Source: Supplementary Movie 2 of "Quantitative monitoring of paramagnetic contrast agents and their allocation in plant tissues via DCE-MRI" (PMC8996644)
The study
The authors adapt dynamic contrast-enhanced MRI, a medical imaging method, to plants. They cut a barley stem (Hordeum vulgare, cultivar Barke, main seed filling stage), stand it in nutrient solution inside a 9.4 T magnet, add the gadolinium contrast agent Gd-DTPA (1 mM final in the solution), and calculate its local concentration in the tissue from changes in the relaxation time T1.

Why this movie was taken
It covers the whole observation. Single panel: one axial cross section of the stem, whose inner space is filled with air. Vascular bundles lie within the parenchyma of the stem wall. Grey is the MR image (in the matching figure, taken before the agent was added); colour is calculated Gd-DTPA concentration (bar labelled 0.1 to 0.5 mM, blue low, red high). Images took 32 s each, with a sliding average of 16. Printed clock: 0 h 00 min to 14 h 46 min. In-plane resolution 35 µm, slice 1 mm thick; no scale bar. Which of the five slices is shown is not stated.

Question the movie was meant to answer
Where in the stem cross section does the contrast agent appear, when, and how does its concentration change over time?

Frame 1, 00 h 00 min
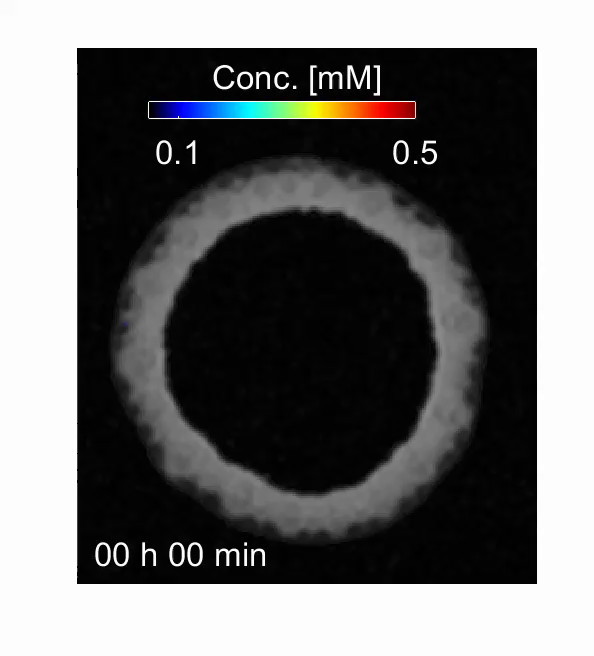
The barley stem is a hollow culm, and at main seed filling it normally carries water and minerals upward in xylem and sugars toward the grain in phloem. Both tissues run in vascular bundles embedded in the parenchyma of the stem wall, faintly visible here as rounded outlines within the water-rich ring around the air-filled cavity. The patchy, low-signal outer margin probably reflects drier fibre tissue and air-containing green cortex beneath the epidermis.

Xylem sap moves through dead, open vessels, pulled mainly by evaporation from the shoot above. Cutting the stem removes the root and its selective endodermis, so Gd-DTPA can enter the vessels directly. This hydrophilic, charged chelate is known to cross intact plasma membranes poorly, so it should trace vessels and cell walls rather than living cell interiors. The experiment asks which bundles deliver it, and whether it then leaks sideways into the surrounding parenchyma or is cleared.

At the start, the wall holds essentially no detectable agent: neither bundles nor parenchyma show a concentration signal. A single faint spot at the outer edge is most likely noise in a low-water region, since it matches no bundle. Averaging 16 images, about 8.5 minutes, will blur rapid arrivals.

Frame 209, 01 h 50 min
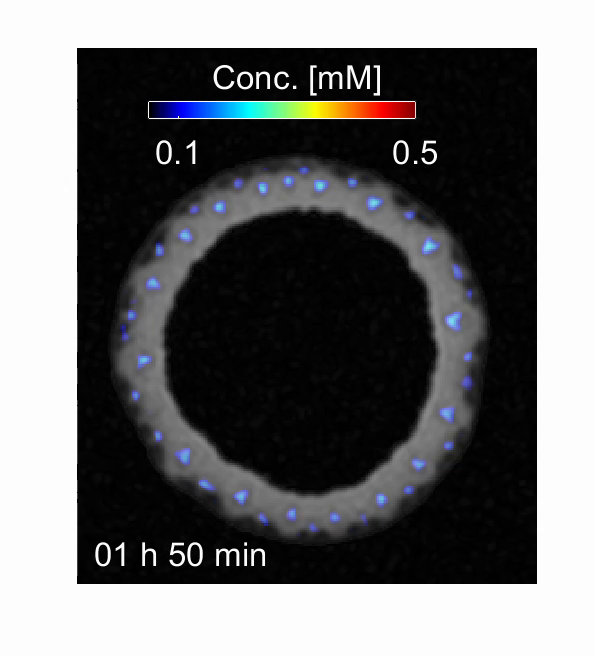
The xylem is now carrying Gd-DTPA up through essentially the whole ring of bundles, both the large ones within the wall and the small ones near its periphery. Delivery is uneven: the first bundles appear at about 10 min, and by 19 min those along one arc are already well loaded while those opposite are barely detectable. Nearly every bundle is marked by 37 min. The leading ones reach about 0.15 mM by 30 min and then rise only slowly, while the later bundles gradually catch up. Neighbouring bundles probably differ in flow, through their connections to transpiring leaves or vessels blocked at cutting.

In the largest bundles the agent forms a wedge pointing toward the cavity, on the bundle's inner side. This fits the V-shaped xylem known in grasses, with phloem lying outside it. Readings of only about 0.15–0.2 mM, against 1 mM in the solution, probably reflect voxels mixing vessel sap with agent-free cells.

Parenchyma stays below detection, which here is about 0.05 mM. Cell walls occupy so little of each voxel that some agent could already be spreading there unseen.

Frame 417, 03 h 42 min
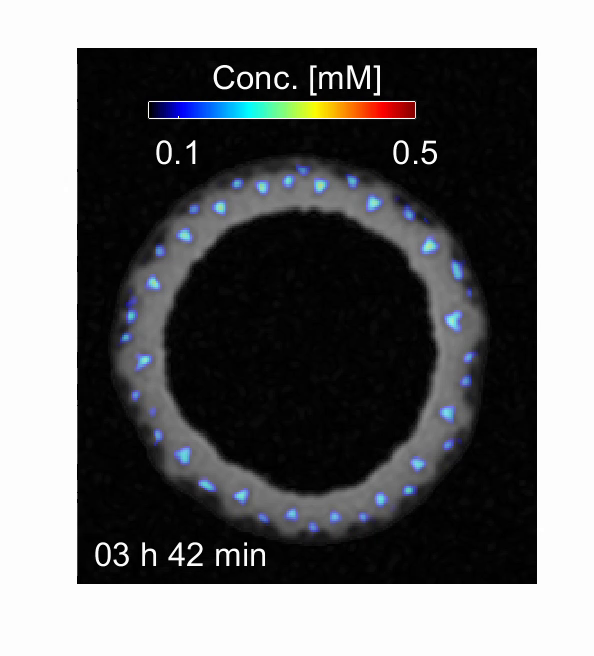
The xylem keeps taking up Gd-DTPA as a slow build-up inside bundles already marked, continuing the gradual rise that followed the first half hour of fast filling. Large bundles climb from roughly 0.15–0.2 mM to about 0.2–0.3 mM without an abrupt step, and the wedges fill out slightly but stay within the bundle. Small peripheral bundles strengthen too, and one faint new site, probably a minor bundle, becomes persistent by about 3 h.

Sap flow alone should bring each vessel quickly to a plateau, so the slow rise probably reflects agent seeping into the walls around the vessels, or slow vessels still filling. Gradual mixing of the supply solution would look similar.

Parenchyma still shows no signal, although free diffusion could cross this wall in two hours. Living membranes probably confine the agent: in maize stems a gadolinium chelate was treated as unable to enter cells and as staying in extracellular space (PMC9228485). Bundle sheaths may help; in rice leaf sheaths the layer around the bundles is suberized (PMC12222923). Neither barrier is tested here.

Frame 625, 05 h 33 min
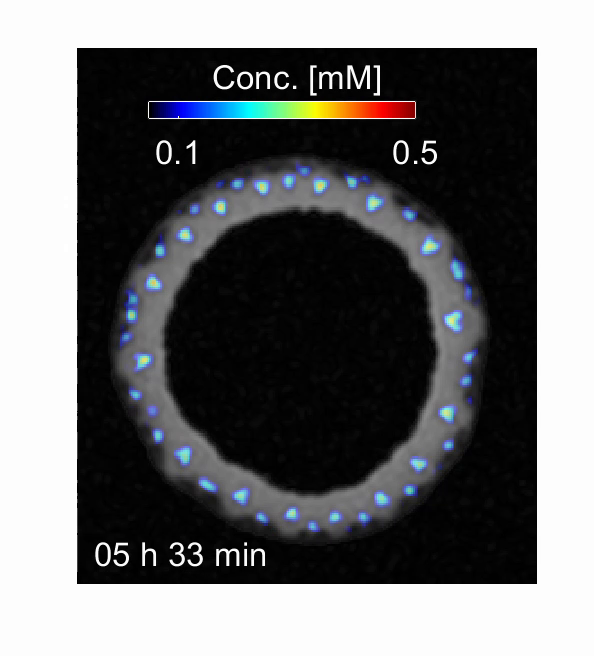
The xylem is still accumulating Gd-DTPA, slowly and in place, with no plateau after five and a half hours. Cores of many large bundles climb gradually to roughly 0.3 mM, a little higher in a few, while their wedges barely widen. The agent is therefore mostly building up within the xylem region rather than advancing outward. It is probably filling walls and small spaces between the vessels, or slower vessels, while the bundle's surrounding cells hold it in; a gradually rising concentration in the supply solution remains possible.

Bundles along one side of the stem still lag at about 0.2–0.25 mM. A difference lasting this long probably reflects vessel size or number, or persistently weaker flow, more than late arrival.

The faint minor bundle noted earlier has persisted and strengthened slightly, which supports its being a real conduit. Flecks in the water-poor outer margin come and go, so they are no evidence of leakage. Parenchyma remains below detection, and no bundle shows clearance.

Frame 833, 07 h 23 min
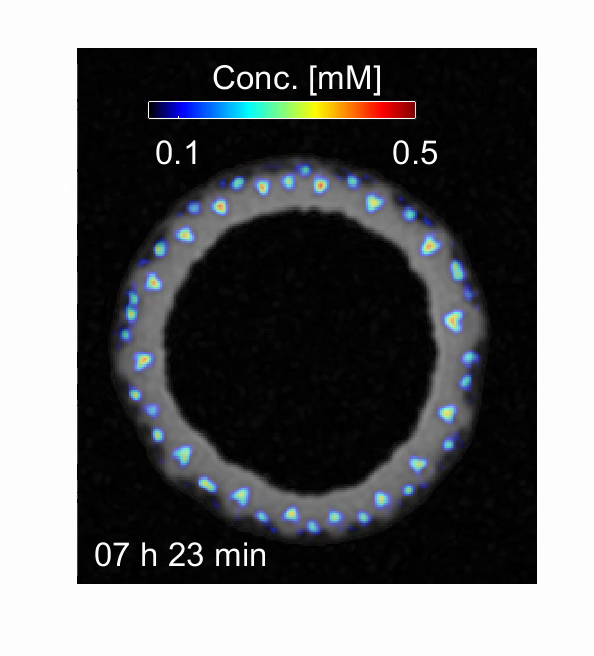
The bundles that loaded first are still concentrating Gd-DTPA, most strongly at the centre of their xylem. In several large bundles, cores climb from about 0.3–0.35 mM to roughly 0.4 mM, with most reaching this level after about 6.5 h, while the wedges keep nearly the same outline. Most agent is therefore being retained around the conduits. Besides seeping into walls, it could be left behind where living cells draw water sideways from the xylem and exclude the chelate, but the movie cannot separate these.

The lagging bundles also rise, but only to about 0.3 mM, so the absolute gap to the leading bundles has widened slightly. Because both groups rise by roughly similar proportions, about a sixth, a strengthening supply solution still fits, with each bundle's vessel share setting its level.

Small peripheral bundles and the once-faint minor bundle strengthen modestly. Nearly all the parenchyma remains below detection, but the first sparse patches near 0.07 mM appear in outer tissue around the peripheral bundles. They are too few to separate a beginning leak from noise. Nothing clears or plateaus.

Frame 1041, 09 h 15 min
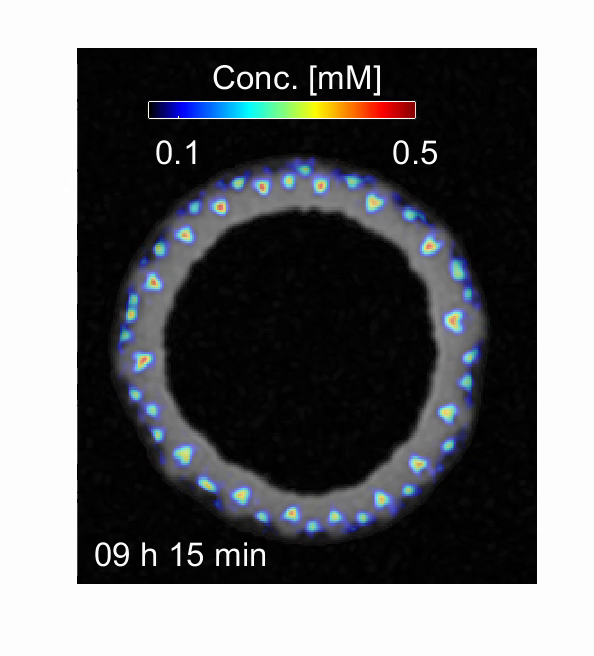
The large bundles are still concentrating Gd-DTPA in their xylem, leading and lagging ones alike. Hottest cores climb from roughly 0.4 to 0.41–0.47 mM in most leading bundles and from about 0.3 to 0.32–0.40 mM in the lagging ones. Both groups gain about an eighth, so lagging bundles stay at roughly five sixths of the leading level and the gap does not close. That constant proportion fits a supply, or a filling process, shared by all bundles and scaled by each one's vessel share. Individual bundles differ by more than this, so local filling still contributes. Uptake slows slightly in all classes, with no sign that the leading bundles in particular are near a limit.

Small peripheral bundles gain about as much in proportion, and one of the dimmest strengthens clearly. Weak signal of about 0.07 mM now appears at many more places around them and toward the outer margin, and by 9 h it marks nearly a fifth of the outer half of the wall between bundles. Individual patches still flicker, but their growing number suggests that agent is beginning to seep through walls into the outer tissue. Noise in the water-poorest margin remains possible. Almost all the inner parenchyma, by contrast, stays below detection, and nothing clears.

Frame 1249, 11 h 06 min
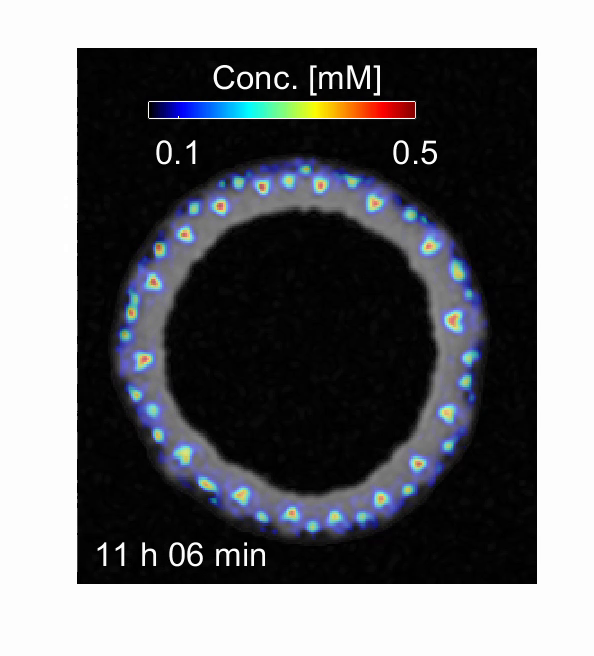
Gd-DTPA now appears to be leaving the bundles: weak signal, mostly 0.06–0.1 mM, joins up around and between them and marks just over half of the outer wall tissue. It grows progressively over the interval and at many sites at once, which makes noise an unlikely explanation. At the same depth in the wall, tissue close to a bundle becomes detectable well before tissue midway between bundles. That pattern points to the bundles as the source, and a uniform drift in T1 would not produce it, although drift could still add to the reading. The bundle's surrounding cells therefore slow the agent rather than contain it. Because the chelate crosses membranes poorly, it is probably moving through cell walls.

The parenchyma lining the cavity stays below detection. Distance from a bundle cannot be the whole reason, since outer tissue fills earlier than inner tissue equally far from one. Evaporation from the stem surface could draw water and agent outward; alternatively, the inner cells may have less wall volume.

Within the xylem, large-bundle cores rise more slowly but steadily, most leading ones to 0.45 mM or above and lagging ones to 0.34–0.43 mM. Small peripheral bundles on average gain no more. No bundle clears.

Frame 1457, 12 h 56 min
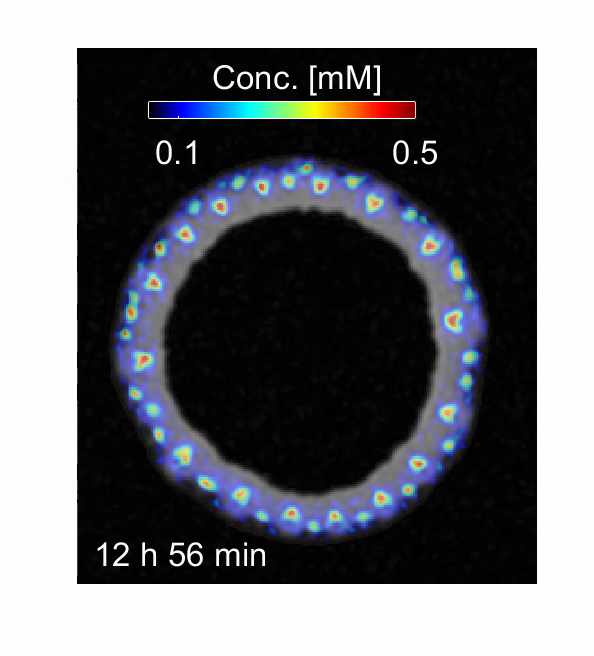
Gd-DTPA is still spreading through the ground tissue of the wall, now inward as well as between bundles. Weak signal near 0.08–0.1 mM gradually joins into an almost continuous band, passing the inner tips of many large bundles and leaving roughly the inner quarter of the wall, beside the cavity, mostly below detection. This inward spread means an outward pull by surface evaporation cannot be the whole story; diffusion away from the xylem fits better, although slow crossing of the detection threshold could look like a moving front.

If walls make up about a tenth of the tissue volume, a 0.08–0.1 mM average would require roughly 0.8–1 mM within them, close to the supply. The agent may therefore also occupy sap-filled intercellular spaces or leak into some cells; T1 drift could inflate the reading.

Large xylem cores have not reached a plateau. Most leading bundles climb to about 0.48–0.5 mM, where their hottest points meet the top of the display scale and any further rise there would be hidden. Lagging bundles rise to about 0.38–0.45 mM. The rise in leading cores is roughly half as fast as at 6–7 h, while the lagging ones have slowed less, so supply still exceeds outflow and sideways loss, but by a narrowing margin. Small-bundle changes are mostly slight.

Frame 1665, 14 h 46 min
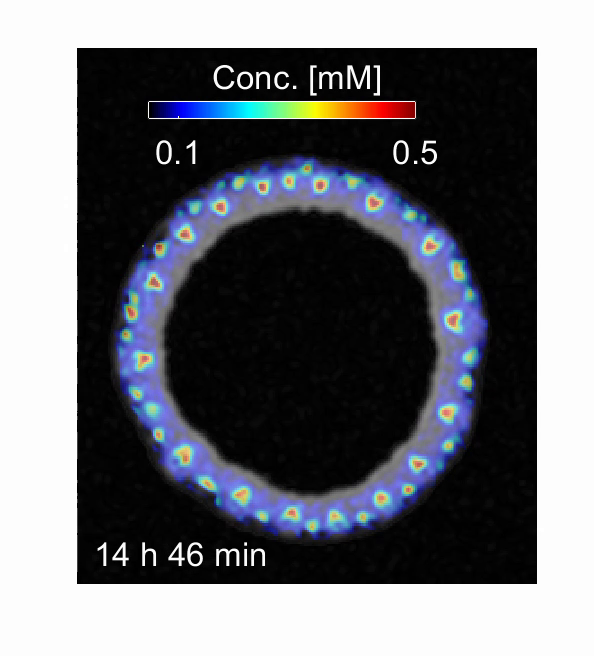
The parenchyma is still gaining Gd-DTPA, and so is the xylem. Weak signal around 0.1 mM becomes denser between bundles and creeps gradually toward the cavity, narrowing the undetected inner rim to about a fifth of the wall but not closing it by the end. No phase stands out as fast. Inward spread from the bundles therefore continues to fit slow movement through cell walls, although inner cells may simply be nearing the detection limit, and T1 drift remains possible.

The contrast between xylem and parenchyma remains strong but softens a little: outer parenchyma gains about a fifth, against less than a tenth in the lagging cores. Confinement need not explain all of what remains. Vessels offer the agent a large open volume, while walls are a small fraction of parenchyma, so equal local concentrations would still give very different voxel averages.

Hottest points in the leading cores now sit at about 0.48–0.5 mM, the top of the display scale, so their true peaks may be higher. Their less concentrated edges are still rising. The lagging bundles climb at least as fast, to about 0.41–0.48 mM, and begin to narrow the gap. Most small-bundle changes remain slight. No bundle clears, as expected if the supply still contains agent.

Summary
The xylem of this cut barley stem carries Gd-DTPA up from the solution, and the bundles then appear to release it slowly into the surrounding wall tissue. No agent is detectable in bundles or parenchyma at the start. The first bundles appear at about 10 min, those along one arc are loaded by 19 min, and nearly all are marked by 37 min. The agent forms wedges on the inner side of large bundles, where grass xylem lies. Large-bundle cores then build up gradually in place, from about 0.2–0.3 mM at 3 h 42 min to about 0.4 mM in the leading bundles at 7 h 23 min. The rise slows but never stops: leading cores reach 0.48–0.5 mM, the top of the display scale, and lagging ones about 0.41–0.48 mM by the end.

Sparse weak signal appears in the outer tissue from about 7 h and spreads clearly between the bundles from about 9 h, at roughly 0.06–0.1 mM. It marks just over half of the outer wall tissue by 11 h and nearly all but the inner fifth of the wall, beside the cavity, by 14 h 46 min. Movement through cell walls probably explains this, since gadolinium chelate is regarded as staying outside cells in maize stems (PMC9228485). No bundle clears.

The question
Gd-DTPA appears first in the xylem of large and small bundles, mostly within 37 min. It accumulates there for hours and becomes widely detectable in the parenchyma only late. The movie answers where and when clearly for the bundles: the 3 h 42 min and 7 h 23 min frames show signal confined almost entirely to them, and those at 11 h 06 min and 14 h 46 min show the later spread.

It answers the concentration question only partly. Each value averages vessels, walls and cells, peaks above 0.5 mM cannot be read, and agent below about 0.05 mM is hidden, so parenchyma may have begun filling earlier. T1 drift could also inflate the weak late signal, though drift alone does not explain why tissue near bundles becomes detectable first. This is one slice of one stem.

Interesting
Bundles in the same ring load unequally, and lagging ones hold a nearly constant four fifths or so of the leading level for much of the movie. They may differ in vessel area, leaf connections or blockage at cutting. I am confident of the difference, not its cause. Vessel measurements in sections of the imaged stem, flow MRI and selective leaf removal would test this.

Xylem signal keeps rising for hours after arrival, longer than sap flow alone should require. Agent may enter surrounding walls or be left behind as cells withdraw water. The proportional rise in all bundles also fits a supply that mixed slowly, so confidence is moderate. Sampling the solution, changing transpiration and switching to agent-free solution would separate these.

Outer wall tissue becomes detectable before inner parenchyma, even at the same distance from a bundle, and most of the rim beside the cavity never does. Bundle position alone therefore does not explain the order; wall volume or outward water flow could contribute. Nor does the tissue beside the best-loaded bundles fill first. The late level seems high for walls alone, so sap-filled spaces or leaky cells are possible. An agent-free control stem, elemental gadolinium mapping and viability staining would help.

